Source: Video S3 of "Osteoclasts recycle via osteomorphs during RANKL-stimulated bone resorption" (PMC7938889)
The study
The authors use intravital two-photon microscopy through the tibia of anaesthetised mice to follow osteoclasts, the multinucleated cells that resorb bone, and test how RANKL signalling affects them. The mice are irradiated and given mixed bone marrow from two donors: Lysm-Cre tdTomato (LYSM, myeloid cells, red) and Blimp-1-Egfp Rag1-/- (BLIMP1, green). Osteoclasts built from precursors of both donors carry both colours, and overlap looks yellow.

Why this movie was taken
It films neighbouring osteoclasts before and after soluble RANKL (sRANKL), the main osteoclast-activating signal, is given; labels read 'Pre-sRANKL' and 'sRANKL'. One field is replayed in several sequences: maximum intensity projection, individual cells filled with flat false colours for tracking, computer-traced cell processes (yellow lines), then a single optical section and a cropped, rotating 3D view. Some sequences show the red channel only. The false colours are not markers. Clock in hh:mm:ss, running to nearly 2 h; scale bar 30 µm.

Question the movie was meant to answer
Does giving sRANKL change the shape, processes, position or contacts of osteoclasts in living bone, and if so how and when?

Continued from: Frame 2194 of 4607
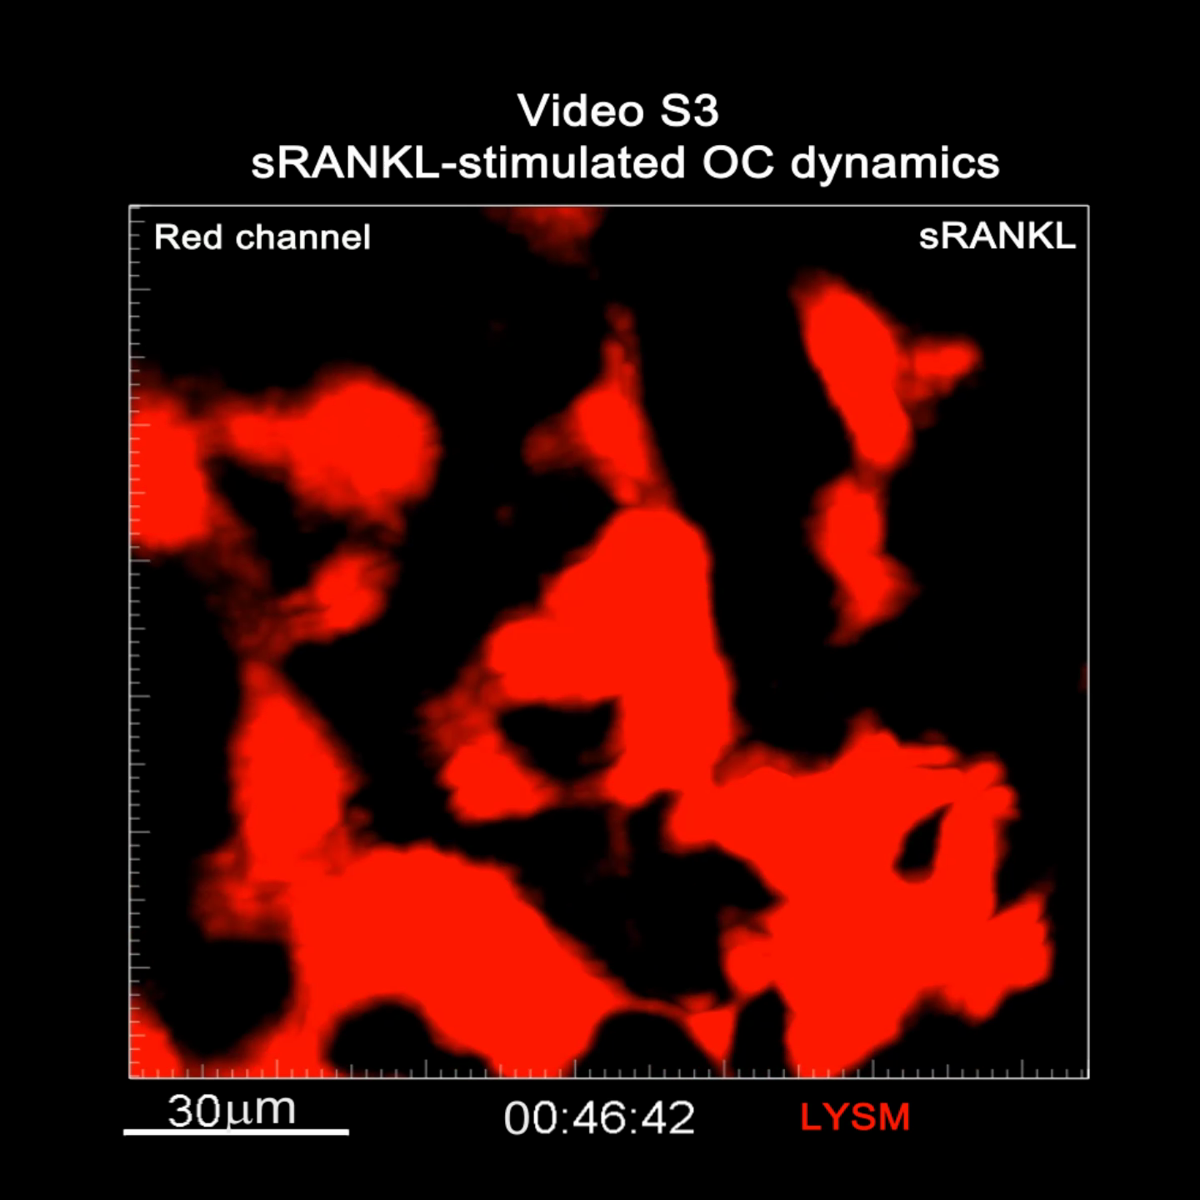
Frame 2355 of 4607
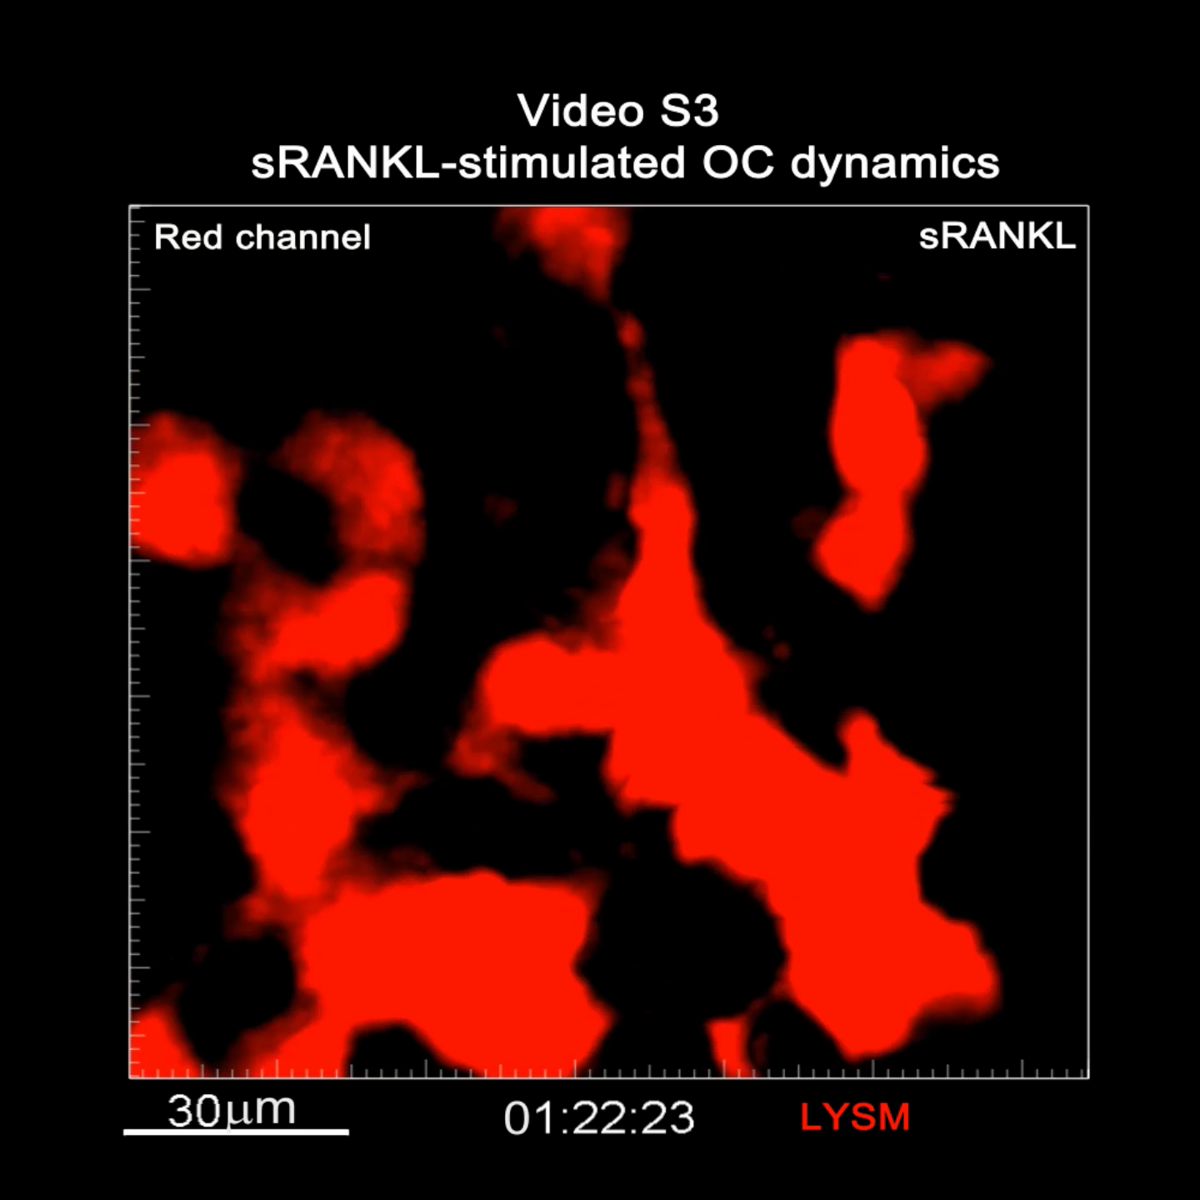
The compact and elongated osteoclasts merge into one taper while the arms around them withdraw, and both changes run through a long stretch with no shift of the field. The neck between the two cells fills with LYSM signal by about 56 min, stays 6–7 µm wide, and by 65 min they form a single taper. From 46 to 72 min the LYSM-positive outline of the osteoclast group shortens steadily by about 4 µm per minute, several times faster than before sRANKL. Such a gradual loss points to real retraction rather than a change of depth.

The junction with the right-hand cell is harder to read. It keeps a notch or seam to 1:11, then appears about 16 µm wide at 1:13 in one step, as the whole field shifts about 3 µm. It holds that width to 1:22, but a lasting change of depth could do the same, so the moment of broadening is unknown.

Meanwhile, the right-hand cell's loop opens near 1:05 and its outer arm disappears. The left-hand branched cell becomes blunt, and the thread joining it to the right-hand cell is gone by about 1:10. Fine strands from the elongated cell come and go, and the separate piece shrinks back, supporting its identity as a process.

Actin reorganisation probably underlies both joining and retraction. The faster retraction fits an effect of RANKL, but one field cannot establish it.

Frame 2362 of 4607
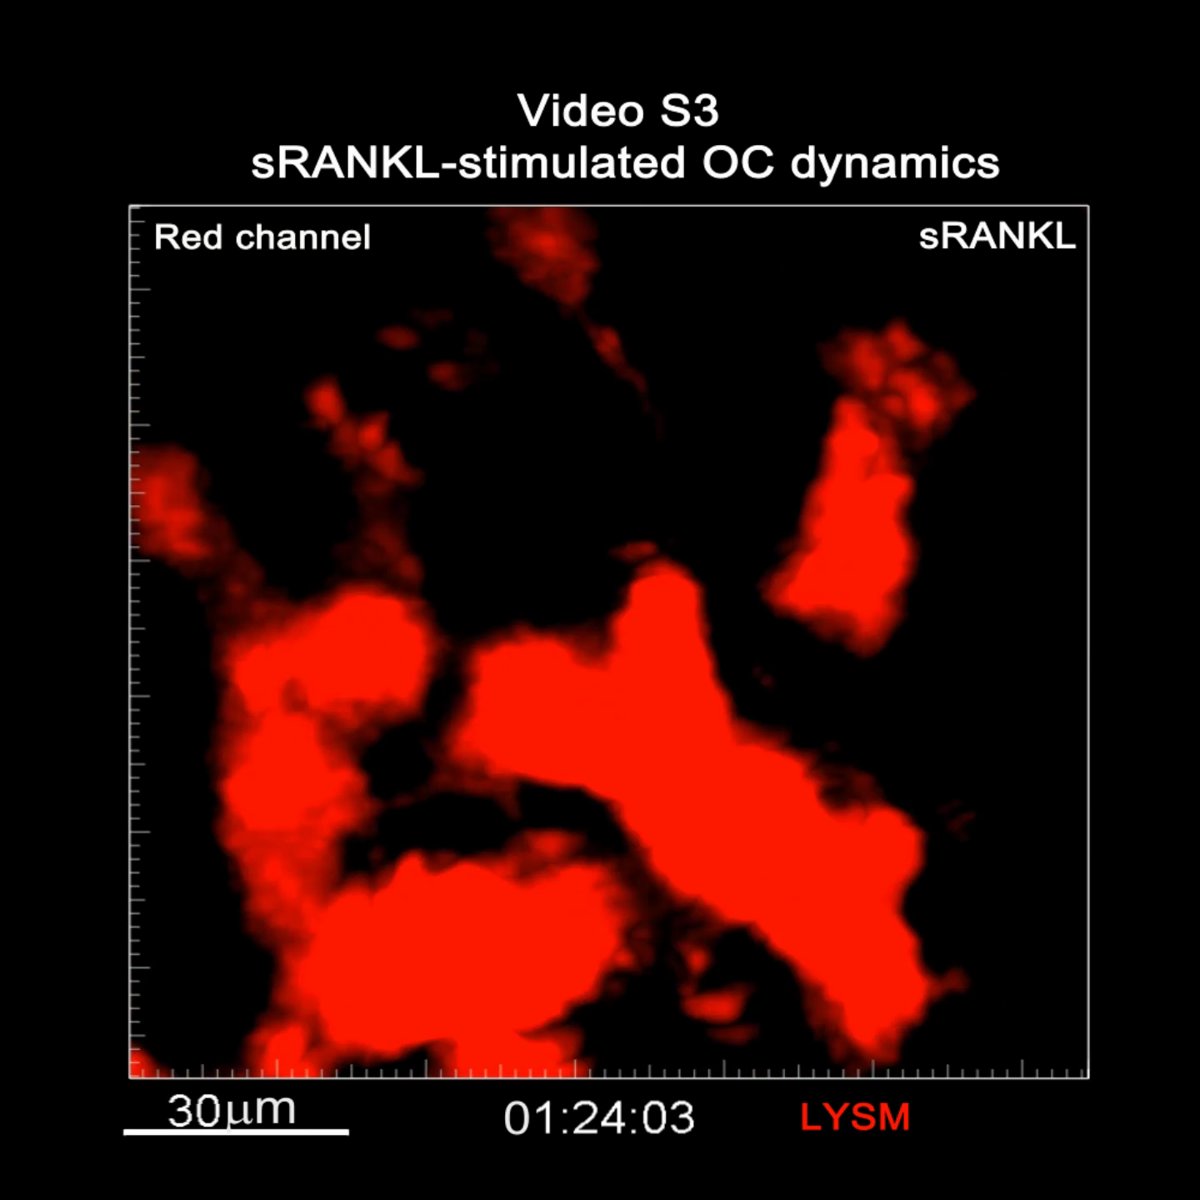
The three-cell chain stays joined, now as one smooth, oblique LYSM-positive body. The stepped notch beneath its junction disappears while the lower part remains broad, which favours a junction with substantial thickness over a thin overlap. It still does not prove shared cytoplasm.

Most other differences probably come from tissue movement or a changed imaged depth, not a burst of osteoclast activity. Within 100 seconds the chain's upper taper loses roughly 35 µm of its length, its lower outer lobe vanishes and its side arm thickens. Meanwhile, unconnected myeloid cells change too: those to the left lose their upper arms, and the separate cell at upper right changes outline and sits several micrometres lower. True withdrawal of the taper would need about 20 µm per minute, far faster than the retractions seen over tens of minutes earlier.

The left-hand branched cell also looks rounder, with faint fragments in the gap toward the chain. These could be fine processes newly in view, so they are weak evidence of renewed contact or an sRANKL effect.

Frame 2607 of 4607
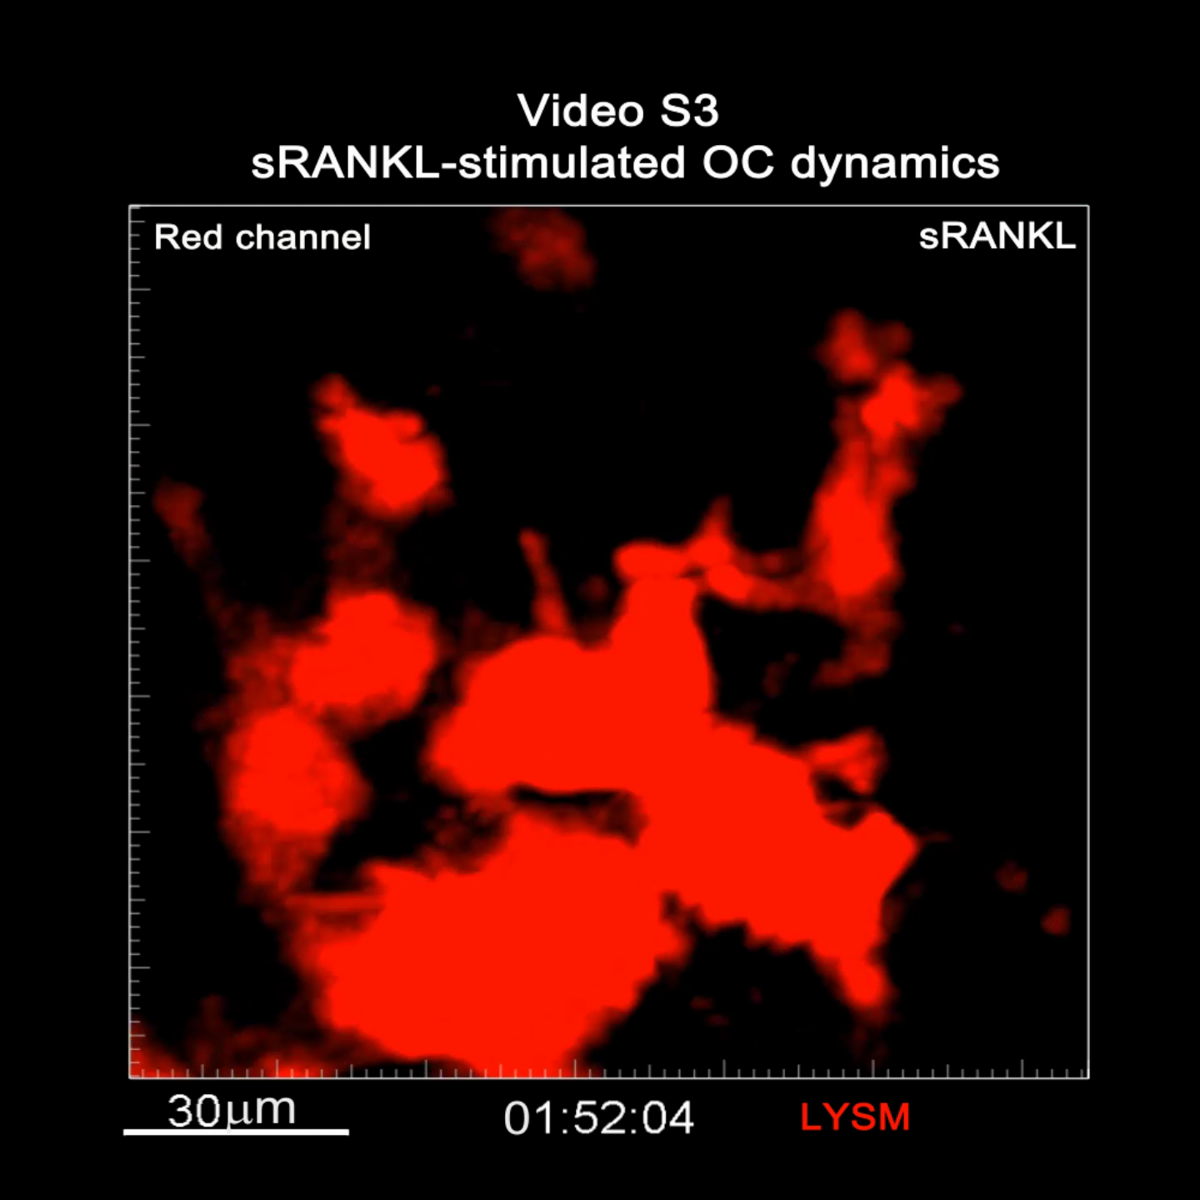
The left-hand branched osteoclast, long separated from the three-cell chain, now joins it about an hour into the sRANKL period. A gap of several micrometres closes to a seam by 1:32. LYSM signal bridges it briefly around 1:37, weakens near 1:40, then holds from about 1:41, and the junction is about 10 µm wide at 1:52. The authors mark fusion here. Because the bodies stay largely in place, the cell's near edge probably advances by actin-driven protrusion along bone. The field shows no lasting shift over this stretch, so this trial contact followed by steady joining is better supported than the earlier joins, but shared tdTomato still cannot prove cytoplasmic continuity.

Other processes turn over. The chain's right edge closes an arm around a tiny gap by 1:41, which reopens by 1:52, while the separate cell beside the chain thins and sends a strand to its upper tip.

The lost upper taper does not return, but neither do the former outlines of the unconnected myeloid cells that changed with it. A lasting shift in depth therefore still explains both, with real withdrawal possible. Joining also occurred before treatment, so sRANKL as the cause remains suggestive.

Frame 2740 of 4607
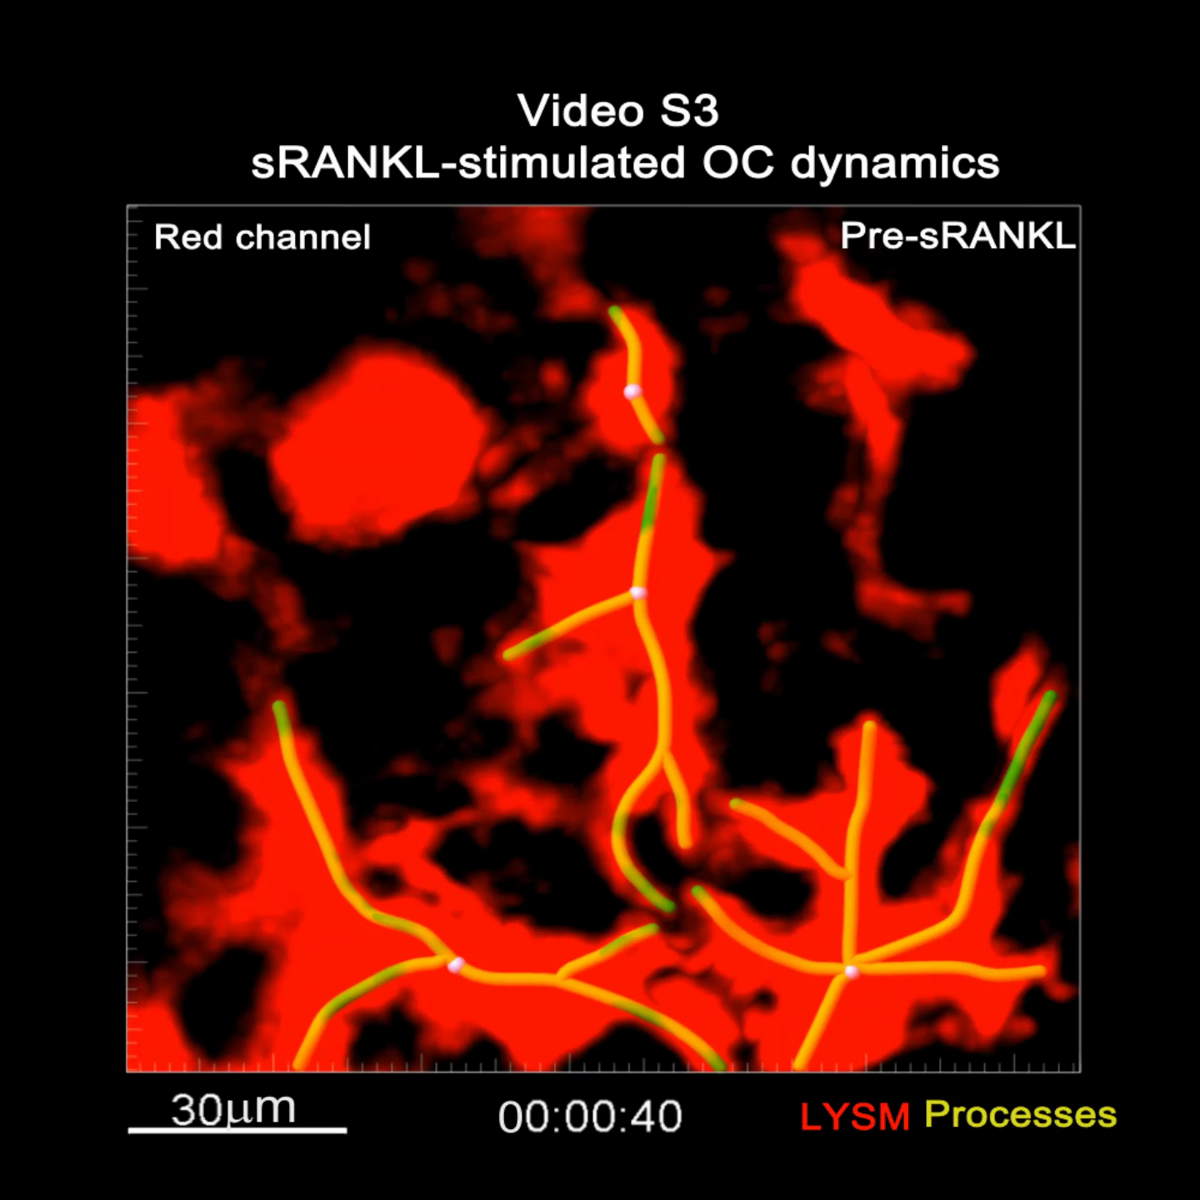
The recording restarts before sRANKL, so the branched cells are the original state, not a recovery from joining. At 40 seconds the four osteoclast-lineage cells are separate, and the authors' traces turn their arms into four trees: two ends for the compact cell, four each for the elongated and left-hand cells, and six for the right-hand cell. These lines mark arm paths, not cytoskeleton, and some run off the field's lower edge.

The arms already point at future partners. Tips of the elongated, left-hand and right-hand cells converge within about 4 µm, while the compact cell's tip faces the elongated cell's across about 2 µm. Later joining therefore builds on existing contacts or near-contacts, probably requiring little migration.

By 1:52 most long arms were gone and the bodies were broad and joined. Arm withdrawal thus accompanies joining, perhaps as cytoplasm and membrane are drawn into the combined body, although the possible depth shift could exaggerate the loss.

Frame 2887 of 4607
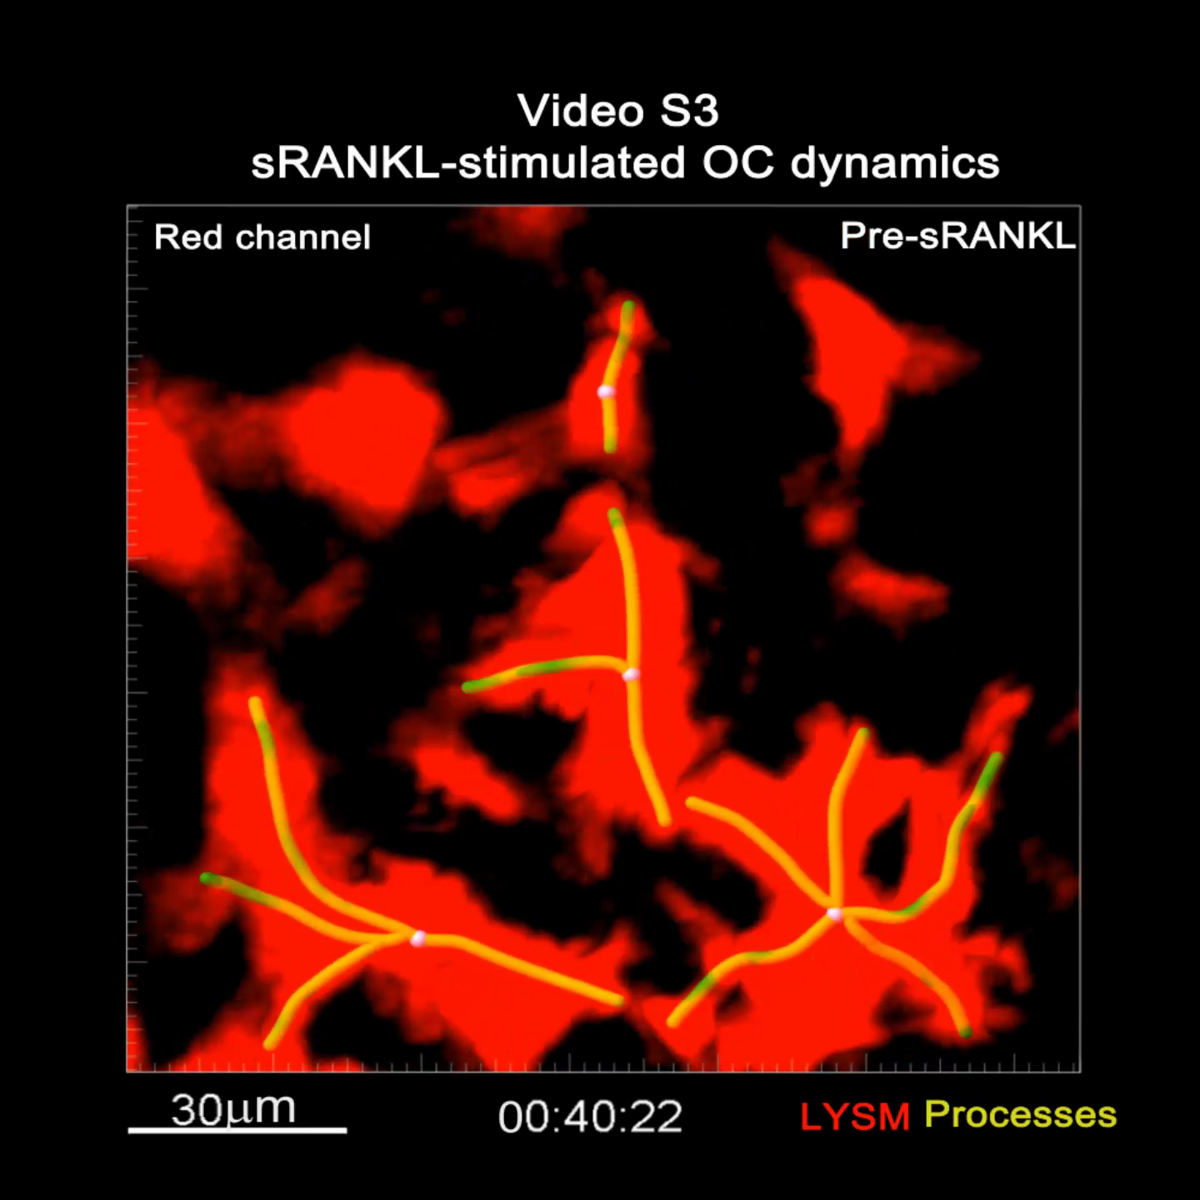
Before sRANKL, the osteoclasts remodel by exchanging arms rather than moving their bodies or withdrawing arms wholesale. The traces show 16 ends at the start and still 17 at 38:22, with six on the right-hand cell. The elongated cell swaps arms repeatedly: it has five ends from about 17 to 30 minutes and four at 34–38 minutes, its upper-left arm is gone at 34, back at 36 and gone again at 38, and its lower fork is lost and restored. Local actin assembly and retraction probably drive this. The fall to 14 ends at 40:22 comes in one step with the field shift described earlier, so it need not be arm withdrawal.

Contacts change unequally. The elongated cell's tip stays near its right-hand neighbour's, about 4 µm away at 40:22, while the gap between traced tips toward the compact cell widens from about 2 to 7 µm by 38:22 and 9 µm at 40:22, so initial proximity did not lead directly to joining.

The authors trace four separate cells throughout, although their fills marked two of them as fused at 2:40. A close contact that may not have shared cytoplasm fits both.

